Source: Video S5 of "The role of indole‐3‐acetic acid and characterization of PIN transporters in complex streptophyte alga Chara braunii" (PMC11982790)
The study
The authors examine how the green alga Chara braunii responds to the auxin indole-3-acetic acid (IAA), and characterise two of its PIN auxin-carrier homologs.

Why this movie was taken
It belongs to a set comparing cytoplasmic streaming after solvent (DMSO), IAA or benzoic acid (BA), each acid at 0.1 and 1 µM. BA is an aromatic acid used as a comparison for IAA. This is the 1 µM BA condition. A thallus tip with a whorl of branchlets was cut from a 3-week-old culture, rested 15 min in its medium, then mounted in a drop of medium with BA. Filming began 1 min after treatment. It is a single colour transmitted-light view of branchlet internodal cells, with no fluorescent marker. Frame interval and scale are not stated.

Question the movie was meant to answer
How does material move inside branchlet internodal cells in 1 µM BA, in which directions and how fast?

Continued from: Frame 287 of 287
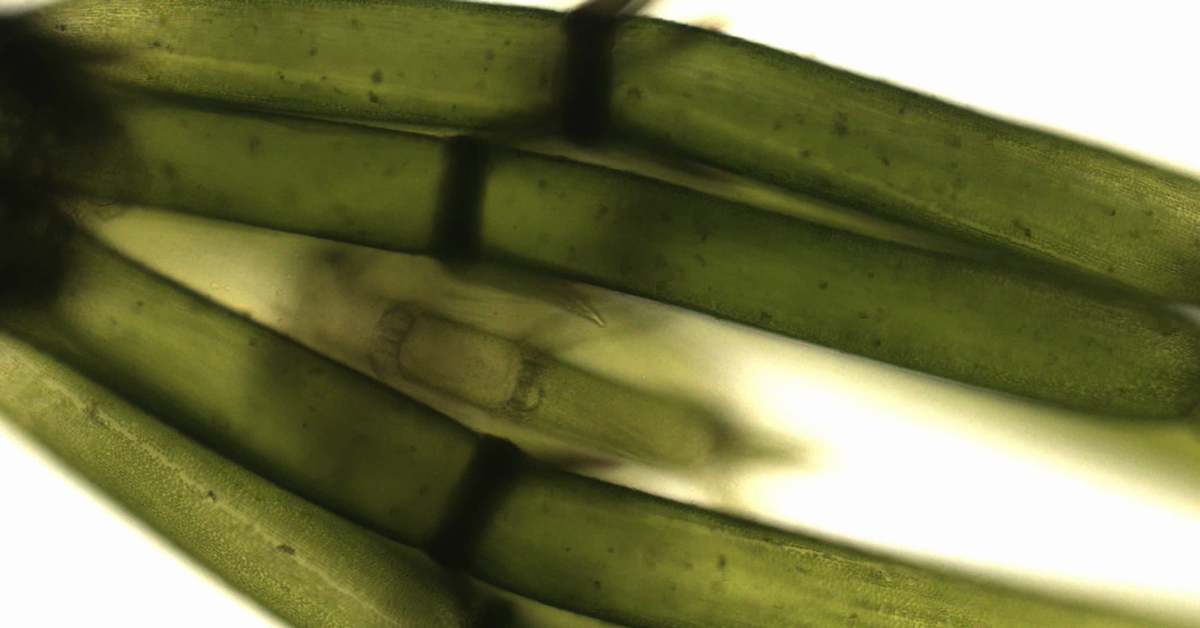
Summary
Each branchlet internode of *Chara braunii* is one giant cell with its own streaming loop. In characean cells generally, myosin XI pulls endoplasm along actin bundles beneath fixed cortical chloroplasts and drags the vacuolar sap along. Neither protein is labelled here.

Inclusions moved from the first frames onward, while walls, nodes and chloroplasts stayed fixed. Opposing arms were visible in both uppermost internodes, both lower-branchlet internodes and the outermost internode. At some cell ends, such as the far end of the uppermost basal internode and the base of the lower outer one, inclusions made a U-turn and stayed within their cell. The second branchlet's basal clump crept stemward throughout, and a short cell of the inner axis carried a few inclusions toward its tip.

In the outermost internode, one clump overtook another beside the chloroplast-free stripe and left it behind (frames 26–69). The slower clump turned repeatedly and later shifted away from the node while a fragment ahead moved stemward (149–243). Free inclusions on the cell's two flanks ran opposite ways. That stripe is probably a neutral line, and the uppermost outer internode has another. No cell stalled or changed stream direction. Times are frame numbers, because the frame interval is unknown. Apparent pauses and jumps, as around frames 39–49 and 209–219, are compression.

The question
Material moves lengthwise in 1 µM BA, both ways within a cell, with directions that persist. Typical advances per 20 frames, in cell widths, were about 0.4 in the outermost internode's fast lanes (either direction), 0.25–0.3 outward in the uppermost outer internode (its quickest inclusions nearly 0.4), about 0.25 outward in the second and lower outer internodes, and 0.2–0.25 in both arms of the uppermost basal one. The lower and second basal internodes' inclusions covered only about 0.1 or less, and bodies near neutral lines less than nearby free inclusions. Such differences may reflect which depth is in focus.

Absolute speed cannot be given without scale and frame interval. Compared with the DMSO movie, and if both match in scale and interval, the fastest tenth of inclusions here moved about 12% farther per frame. The figures were 6% less in 0.1 µM BA, 6% more in 0.1 µM IAA and 23% more in 1 µM IAA. These are single whorls with different cells in focus, so streaming clearly persists, but a small BA effect is not established.

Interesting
1. The outermost internode's rear clump crept stemward until about frame 110, then drifted the other way after about frame 149. Aggregates may cross the neutral line, exchanging material between streams. This is moderately uncertain, since the clump turned and changed shape. Tracking labelled particles at several depths would test it.

2. The second branchlet's basal clump advances about a third less per frame late in the movie (208–287) than early (1–208), as it nears the stem node. Flow may weaken where the stream turns at the cell end, the clump may have changed depth, or BA may act slowly. Confidence in the cause is low: this is one clump, and other streams did not slow alike. Mapping speed against distance from the node, with and without BA, would separate these.

3. Wherever both arms are clear, the outward stream lies on the flank away from the inner axis and the stemward stream on the flank facing it. The DMSO movie shows the same arrangement in its uppermost and lowest branchlets, so BA is unlikely to cause it. Actin polarity may be set by each branchlet's orientation in the whorl, though the view could favour this pattern. Mapping actin polarity around whole branchlets would test it.

